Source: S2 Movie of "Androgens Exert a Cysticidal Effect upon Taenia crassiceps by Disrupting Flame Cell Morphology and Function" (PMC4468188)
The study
The authors culture T. crassiceps cysticerci (bladder-like larvae, ORF strain, taken from the peritoneal cavity of infected female mice) with testosterone or dihydrotestosterone. They examine parasite viability, cytoskeletal proteins (actin, tubulin, myosin) and the flame cells, the ciliated cells of the parasite's excretory system.

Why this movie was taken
It is the testosterone-treated sample in a set with control (S1) and dihydrotestosterone (S3) movies. Live cysticerci were punctured to drain the vesicular fluid, and the inner side of the bladder wall was spread on a slide and viewed unstained at room temperature by Nomarsky DIC (60x objective). Grey levels are optical contrast, not a fluorescent marker. Single panel, 256 by 256 pixels, no printed clock or scale bar. The methods state 3.2 s per frame and 34 frames, but this file has 300 frames, so its true timing is unsure. The hormone dose and exposure for this movie are not stated.

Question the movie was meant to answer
What are the shape and motion of flame cells in live parasite tissue after testosterone treatment?

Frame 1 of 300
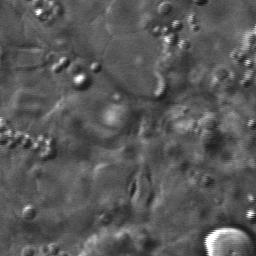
The tissue is the inner bladder wall of a living cysticercus, a larva with no gut that feeds through its outer tegument and regulates fluid through protonephridia. In tapeworms, each protonephridium begins with a flame cell, whose tuft of tightly packed cilia beats inside a barrel formed with the neighbouring duct cell. Dynein slides the tubulin doublets of each axoneme to bend the cilia. The beat is thought to draw fluid through the slits of the barrel wall and push it down the duct, helping clear waste and balance water and salts. Testosterone could disturb this by damaging the ciliary tubulin or the actin-rich barrel, or by draining the cell's ATP, so tuft shape and beating together test the cell's health.

The best candidate flame cell here is a spindle-shaped body whose paired, slit-like edges enclose a smoother core, probably the barrel around its ciliary tuft, with a thin strand leading from its narrow end that may be a duct or a cell process. Around it lie parenchyma with refractile droplets or granules, probably lipid or other stores, and a large bright body that may be a calcareous corpuscle. The candidate keeps an organised outline, but one frame cannot show whether its cilia beat, and without the control any hormone effect remains open.

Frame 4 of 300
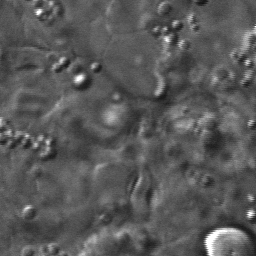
The flame cell is beating: its ciliary tuft swings between an open spindle with two side slits and a sinuous, S-shaped bend, then back and again, while the neighbouring droplets and corpuscle stay put. This local, repeated bending fits a wave passing along the packed axonemes, so dynein is probably still sliding doublets, with enough ATP to drive it. The slits shift with the wave, so they are better read as fluid gaps and tuft edges than as the fixed barrel wall I suggested earlier.

A second structure, near the pair of droplets on the far side of the tissue, alternates between straight parallel edges and a dark lens-shaped gap, so it is probably another flame cell. Both seem to repeat every second frame, but sparse sampling of a fast beat could create this rhythm, so neither true frequency nor synchrony can be read. Motility persists in this treated sample; whether it is weakened needs the control.

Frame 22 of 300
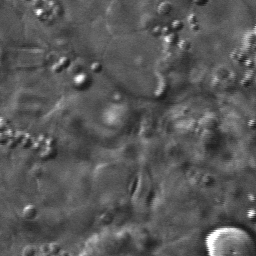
The flame cell keeps beating through this interval, with no visible stall or collapse of its tuft. The gaps along its two sides keep changing length and level: at times one is high while the opposite one is low, and at others one side opens along most of the tuft. This suggests that the packed cilia still bend together, so their axonemes and ATP supply remain good enough for coordinated motion.

The two-frame repeat I noted earlier does not hold as a fixed cycle: similar shapes now return about nine frames apart, as expected if a faster beat drifts against the frame rate. The wave's direction therefore cannot be read, and if the image was built line by line, as the corpuscle's jagged edges hint, some of the S-bend could be recorded timing.

The second probable flame cell has gone from a dark lens to parallel edges, so it is probably still active too. The droplets and corpuscle barely move, arguing against whole-tissue contraction. No hormone effect can be read from sustained motility alone.

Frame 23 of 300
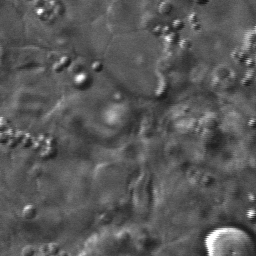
Both flame cells change ciliary posture within this single frame step, so bending continues in two separate units of the protonephridial system. The second, beside the paired droplets, goes from straight, parallel edges to an arched upper edge and a dark lens-shaped gap along its lower side, probably as its tuft bows away from the barrel wall. This return of the lens makes continued beating more likely than a one-time collapse. In the first cell, the gap on one side narrows while the opposite one lengthens, as expected if the packed cilia shift together across the lumen.

The two tufts lie almost at right angles. If the image was scanned line by line, the second tuft runs along the scan lines, so each of its edges is recorded almost at once and its arch is probably a real bend. The first tuft crosses the lines, so its S-bend is the one that timing could exaggerate. The droplets move only slightly, so tissue drift does not explain the reshaping. Neither beat strength nor fluid flow can be read from this step.

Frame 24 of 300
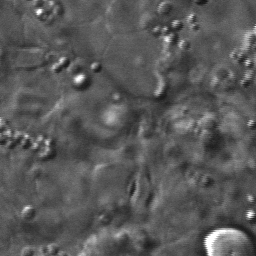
The first flame cell's tuft now carries a bend partway along its length. The long gap on one side has split into two short ones, while a dark lens has opened on the opposite side at about the level where the first side closed. Probably the packed cilia press against one wall there and leave the other, with opposite curvature above and below, as a travelling wave would produce. Line-by-line recording could exaggerate this alternation along the tuft, but not easily the opposition between its two sides at the same level, which is recorded almost together. That strengthens the case that the cilia bend as one bundle.

The second flame cell returns from the arched, lens-shaped state to straight parallel edges, so its reshaping is again reversible, which favours beating over collapse. The surrounding droplets share only a slight common drift. Coordinated bending therefore persists in both cells, but its strength relative to untreated tissue remains unknown.

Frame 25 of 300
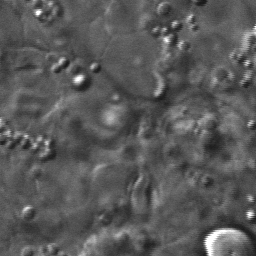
The first flame cell's tuft has swung to the opposite wall. The dark lens that lay beside its middle has nearly closed, and the two short gaps on the other side have joined into one long gap across the level that was shut. The cilia thus lean first one way and then the other at the same point, while the tuft stays about as wide. This is what a bundle bent by alternating dynein activity on opposite sides of its axonemes would do, and it argues against the tuft splaying or swelling. The strand at its narrow end stays put, so the bending is confined to the tuft.

The second cell has regained its arched edge and dark lens, the posture of two frames ago. Both cells therefore alternate over these few frames, probably because each beats faster than the frames can follow. Similar beat rates are possible, but coupling cannot be inferred. The treated cells remain motile; beat strength and flow are still unmeasured.

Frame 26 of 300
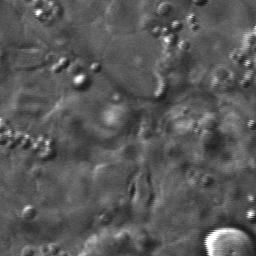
The first flame cell's tuft has swung back to the posture of two frames ago. The dark lens beside its middle has reopened, and the long gap on the opposite side has split into two short ones, pinched near the same level. The bend returns at nearly the same place and size, so the bundle is probably repeating a stereotyped wave rather than twitching irregularly. That requires dynein to switch sides reliably and the axonemes to recover their shape elastically after each bend.

The second cell has again lost its arched edge and lens for straight parallel edges, while its neighbouring droplets barely move. Both cells have thus alternated over the last few frames, as would happen if each completed close to a whole number of beats plus a half between frames. Different true rates could give the same pattern, so it does not show coupling. The treated tissue shows no sign of a failing beat here, but its speed and the flow it drives remain unmeasured.

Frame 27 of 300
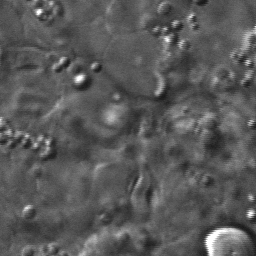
The first flame cell's tuft now holds a clear S-bend. At mid-length it has swung toward the wall where the dark lens was open. That gap now survives only as a slimmer, oblique slit nearer the strand end. On the opposite side, the gap nearer the strand has closed and the other has lengthened across the former pinch. Opposite gaps at different levels fit a wave along one cohesive bundle, with dynein-driven sliding bending neighbouring stretches of axoneme in opposite directions.

A faint outer rim stays nearly still while the tuft's edge moves toward it, so this rim is probably the barrel wall and the slit its fluid space. The slit's shift toward the strand cannot be read as wave direction because the beat is undersampled.

The second cell has regained its arched edge and dark lens, so its reversible beat continues. Both treated cells remain motile, but the flow they drive is not visible.

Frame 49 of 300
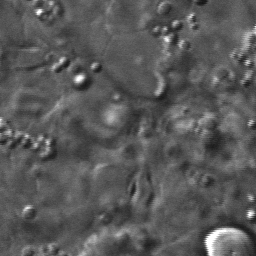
The first flame cell keeps beating in a steady, repeatable form. Its tuft comes back to the S-bend early in the interval, then passes through closely related shapes to a posture with a lens-shaped gap on one side and two short gaps on the other. When the lens lies farther from the strand, the opposite gap shifts the same way and a second one opens behind it, nearer the strand. Gaps that shift together suggest a bend travelling along the axonemes rather than a sway in place, although line-by-line recording of a simple sway could look similar.

In other cilia, bends usually start at the base, but the undersampled beat still hides direction here. The tuft keeps its width inside a nearly stationary rim, so the barrel is not visibly collapsing. The second cell has exchanged its dark lens for a long, shallow edge, probably another phase of its beat. Nothing here suggests progressive failure.

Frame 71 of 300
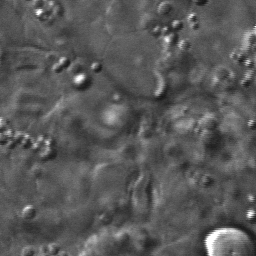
The first flame cell keeps beating through the same small set of postures. The tuft regains its earlier form, a lens on one side and two gaps opposite, then alternates between a long gap facing a smaller lens and an S-bend. It ends in that S-bend, with the lens replaced by a thin oblique slit nearer the strand. The slimmer slit is therefore a phase of the beat, not a sign of weakening.

This repetition suggests that the axonemes, their dynein control and the links holding the cilia together remain intact, probably with the barrel limiting each swing. As the tuft leaves one wall and nears the other, it should shift fluid between the two side spaces; a bend travelling along it could push that fluid toward the duct, but no flow is visible.

The second cell regains a dark lens in place of its long, shallow edge, so it is still active too. The surrounding droplets hold their places. Neither cell shows progressive loss of motion.

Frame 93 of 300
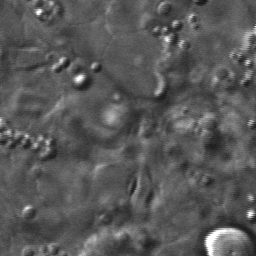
The first flame cell still sends the same bend through its ciliary tuft, with no loss of swing. The tuft returns once to the S-bend, then shows a lens-shaped gap near the strand facing a long gap, and twice a lens farther from the strand facing a short gap that is also farther away. These postures form a graded series, as expected if one bend is sampled at different points along the bundle, though their order still cannot give its direction.

Each lens is probably a small fluid pocket between tuft and barrel. As the tuft pulls off the wall, pressure there should drop and draw fluid in through the barrel slits; a pocket moving toward the cilia's tips would then carry it to the duct. This is inference, since no flow is visible.

The second cell trades its dark lens for thin, straighter edges, so it too remains active. Tuft width and barrel outline hold, giving no sign of fatigue, but comparison with untreated cells is still needed.

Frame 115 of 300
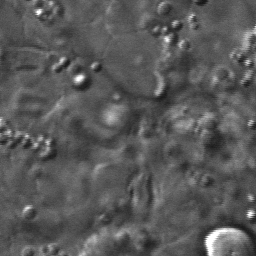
The first flame cell keeps a steady rhythm as well as a constant wave shape. Its tuft revisits three postures: a lens facing one short gap, the same lens facing two gaps, and a long opposite gap with only a small slit left where the lens was. Each returns about seven frames later, compatible with the nine-frame repeat noted earlier if a fast, regular beat drifts slowly against the sampling. A failing axoneme or falling ATP would probably make the returns irregular or shrink the swing, and neither is seen. The smaller lens now is therefore one phase of the beat.

The second cell exchanges thin edges for a dark, lens-like gap and now shows a short straight bar, so it also still beats. Because the bladder was punctured and drained, neither beat needs an inflated vesicle; the cilia probably drive it themselves from local ATP. The fluid load may differ from that in the intact larva, however, so sustained beating here does not prove normal excretion.

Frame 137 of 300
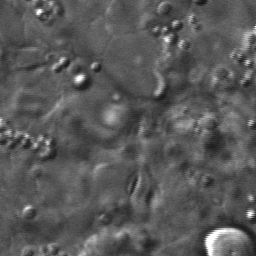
The first flame cell keeps cycling its ciliary tuft through the same wave. A long gap facing a small slit gives way to an S-bend, returns once, and later the tuft pulls off the wall near the strand, opening a wide dark lens there while the opposite gap shortens and lies farther from the strand. Each posture returns about seven frames later, so the beat seems regular and the axonemes still recover their shape elastically. The reopened lens confirms that its earlier shrinkage was a beat phase, not a weakening swing.

The second cell's short straight bar becomes a longer, oblique edge, so it is probably still beating. Close by, a blurred pair of parallel bars lies inside a soft outline. It might be another flame cell lying out of focus, but its bars do not swing or change their contrast as those of the two active tufts do, so nothing here shows that it beats. Sustained motility in this treated tissue still says nothing about flow or hormone effect without the control.

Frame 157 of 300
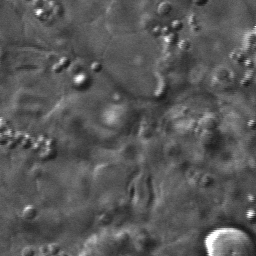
The first flame cell keeps bending its ciliary tuft through the same wave, but its beat rate has begun to shift. The lens-shaped gap near the strand gives way to an S-bend and returns once. It later appears farther from the strand and narrower, while the gap on the opposite side lengthens toward the strand. As one side space shrinks the other grows, so the cilia are probably shifting as a bundle inside a barrel of nearly constant width. Postures now return almost exactly every seven frames, where before they slightly overshot. Beyond any whole beats, the tuft advances by about 0.43 of a beat per frame, down from 0.44. Undersampling hides whether this means faster or slower.

The second cell trades its long oblique edge for a short straight bar, a posture seen before, and holds its own rate. The frames are therefore evenly spaced, and the shift belongs to the first cell: perhaps a small change in its ATP supply, dynein control or fluid load.

The blurred parallel bars nearby stay unchanged, so a third beating cell is not supported. Persistent beating rules out arrest in this treated sample, but not a weaker pump.

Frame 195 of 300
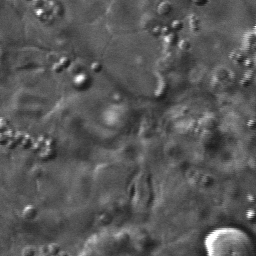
The first flame cell keeps a stable wave shape while its beat rate goes on shifting slowly. The lens between tuft and barrel appears near the strand, with a short gap farther along the opposite wall, then lies farther from the strand facing a long gap. This pair of postures recurs almost unchanged about nineteen frames apart, now a closer match than the seven-frame return. Beyond any whole beats, the tuft advances by about 0.42 of a beat per frame in this stretch, compared with 0.43 just before, so a different spacing brings it back to the same posture. The swing is as wide as before, so the axonemes bend fully while their tempo changes. Dynein control or the load on the cilia may be adjusting, but the true frequency and the direction of the change stay hidden.

The second cell's short bar is now a thicker, wedge-like dark gap, so its tuft still reshapes, and its rate does not follow the first. The blurred bars nearby end as they began and give no sign of beating.

The first barrel neither widens nor collapses, so this treated tissue shows no progressive loss of swing; a uniformly weakened beat remains possible.

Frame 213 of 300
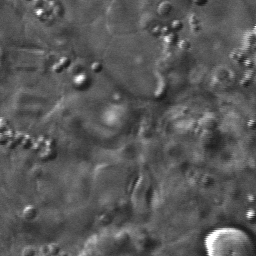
The first flame cell runs its wave with such a constant form that a whole sequence repeats. A lens between tuft and barrel facing a long gap, a lens facing two gaps, an S-bend with a slim oblique slit, and a posture with the long gap opposite again come in order. The first three then return almost unchanged twelve frames later, ending in the S-bend seen now. Over these few frames the beat is nearly regular. Across the longer record it is not: the closest return has moved from seven frames to nineteen and now to twelve, as expected if the rate slides slowly against the sampling. The swing keeps its width, so ATP and dynein still suffice for full bends while the tempo changes. The true frequency and wave direction remain hidden.

The second cell does not keep this timetable. When the first cell returns to its starting posture, the second has gone from a dark wedge to thin, straight edges, and it ends with similar edges. Its own rate is steady, so the two tufts are not phase-locked, each probably being driven by its own axonemes. The blurred bars nearby do not change.

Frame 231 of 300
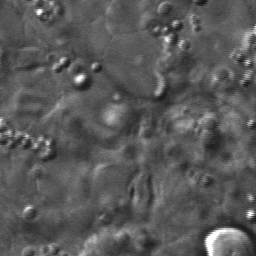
The first flame cell holds its wave shape while its tempo keeps sliding. From the S-bend, the gap opposite lengthens while the slim oblique slit shrinks. A lens between tuft and barrel then opens farther from the strand and next sits closer to it, facing two gaps. The S-bend returns twelve frames after its start, and the next two postures follow, but this match is already looser than in the previous stretch; seventeen frames now gives the closer return. The beat rate is therefore still changing. Nothing in the swing's width or the tuft's cohesion declines with it, so a failing axoneme is unlikely, but whether the cilia beat faster or slower cannot be read. The lens seems to step toward the strand, but undersampling could reverse that direction.

The second cell has traded thin, straight edges for a slender dark wedge along one side. It differs between the first cell's two matching S-bends, which again shows the tufts are not phase-locked and that the match is not repeated footage. Each tuft probably sets its own rate through its axonemes, without a shared pacemaker.

The blurred bars nearby show no beat. Steady swing still leaves pumping strength and hormone effect open.

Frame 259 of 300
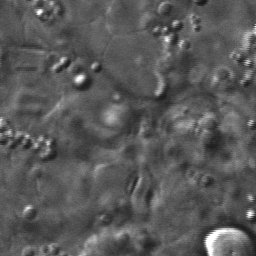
The first flame cell still bends its ciliary tuft through the full wave, and its slow change of beat rate is now plain. A small lens facing a long gap passes through S-bends, then a dark oblique lens opens near the strand while the opposite gap shortens farther along. Postures nineteen frames apart, once a close match, now agree only loosely: the long opposite gap returns with a slimmer slit beside it, and an early S-bend is answered by a much wider lens. Uneven frame timing is not the cause, because the second cell, recorded in the same frames, keeps its own rate. The change is therefore local to the first cell, perhaps in ATP supply, dynein activity or fluid load. The wide lens shows that the swing itself has not shrunk.

The second cell's dark wedge deepens and later gives way to a short straight bar, while its opposite edge becomes long and sharp. Both sides change, so its tuft probably shifts as a bundle too. The blurred bars nearby do not beat. The treated cells stay motile, with pumping strength unmeasured.

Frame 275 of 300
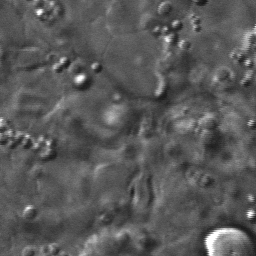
The second flame cell now shows most clearly that its tuft bends as a bundle and carries a wave. When its upper edge is long and reaches toward the paired droplets, the lower gap is short. When the upper edge is short, the lower gap lengthens into an oblique wedge toward the same droplets, as it does now. Both edges move nearly together, as if the packed cilia lean toward one barrel wall and then the other. Points along the tuft reach the same bend at different times, spread over about a third of a beat. The tuft lies along the scan lines, so recording order cannot create this lag, and a travelling wave fits better than a sway in place. Its direction stays hidden by undersampling. The paired droplets also rock faintly at this cell's rate, so its beat tugs the tissue beside it.

In the first cell, the wide oblique lens beside the tuft has shrunk to a small slit while the short gap opposite has become long, another phase of the same wave rather than a weaker swing. The blurred bars nearby do not beat. Dynein-driven bending therefore persists late in this treated sample; the flow it produces remains unknown.

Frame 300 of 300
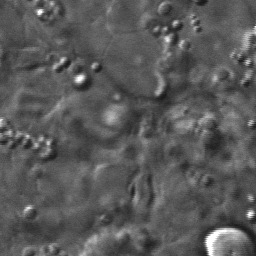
The first flame cell is still beating in the last frames, with swings as wide as before. From a long gap facing a small slit, its tuft enters an S-bend with an oblique slit toward the strand, then leaves a dark lens facing two gaps. All three postures come round again about seventeen frames later, though the last differs clearly: the opposite gap is now continuous. Seventeen is no longer a good return, because the beat rate has kept sliding. The tightest repeat is now five frames, and beyond any whole beats the tuft advances by about 0.40 of a beat per frame. Since the second cell holds its own rate in the same frames, this is a real change in the first cell's tempo; undersampling hides whether it rose or fell.

The second cell's lower gap is now slightly shorter and less wedge-like, a modest change within its known range. The blurred bars nearby still show no beat.

To the end, dynein, ATP supply and ciliary links therefore still support coordinated bending in this treated tissue, with no visible tuft splaying or barrel collapse. Whether testosterone slowed or weakened the pump needs the control and faster imaging.

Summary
Tapeworm larvae move excretory fluid through protonephridia, which begin in flame cells. Dynein slides microtubule doublets in each cilium, bending the packed tuft inside a slit-walled barrel; this is thought to move fluid along the duct [PMC3055865]. No flow is visible here.

The file's timing is uncertain, so I give frames; their spacing was even. The first flame cell is an organised spindle in frame 1 and is clearly beating by frame 4. In frames 22–27 its tuft swings between opposite walls and forms S-bends, opening and closing the side spaces without splaying. The same postures recur through frame 300 with an unchanged swing. Its tempo is not constant: beyond any whole beats, it advances about 0.436 of a beat per frame until roughly frame 110, then slides steadily to about 0.40 by the end, so the closest return moves from 16 frames early on to 7, 19, 12, 17 and finally 5. The second flame cell, beside the paired droplets, keeps a steady 0.477 throughout, alternating straight edges with a dark lens or wedge. A blurred barred structure nearby never beats visibly.

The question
Partly answered. In this testosterone-treated sample, the best-resolved flame cell keeps a spindle shape and a cohesive tuft within a barrel that neither collapses nor swells. Its tuft bends reversibly from wall to wall; frames 23–27 show this best, and frames 195 and 300 show that shape and motion persist. The second cell also moves, and a bend passes along its tuft with a lag that line scanning cannot create, so it probably carries a travelling wave. Treatment therefore did not abolish beating in these two cells. True beat frequency, wave direction and pumping strength cannot be read, because the beat is undersampled. The control (S1) and dihydrotestosterone (S3) movies also show beating tufts, but S1 is a short record with drifting tissue, so beat strength cannot be compared. With dose and exposure unstated too, this movie cannot show whether testosterone altered either shape or motion.

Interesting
1. The first cell's beat rate drifts smoothly after about frame 110 while its neighbour's stays fixed and neither swing shrinks. Each tuft therefore sets its own tempo, with no phase-locking. Confidence is high that the drift is real, since both cells share the same frames. Its direction and cause are unknown: warming, ATP, calcium or fluid load acting on one cell are possible. The flame cell in S3 drifts too, so this need not be a testosterone effect. High-speed imaging of several cells over minutes, in control and treated tissue, would test it.

2. The blurred, barred structure beside two active neighbours shows no beat, though a tuft as strong as the second cell's would have been detected through moderate blur. It could be a resting or damaged flame cell, one far out of focus, or another structure. Confidence in its identity is low. Focus stacks at high speed, then tubulin and actin staining of the same site, would identify it.

3. A small group of granules near the large droplet cluster rearranges slowly, from two main bodies (frame 1) to a compact chain (frame 195) to a separated row of three (frame 300), while neighbouring droplets hold their places. The granules may diffuse in a fluid space, be carried along microtubules, or turn so that a hidden one comes into view. The rearrangement is certain, its cause unknown. Tracking in three dimensions with and without microtubule or ATP inhibitors would separate these, and a lipid dye would test their content.

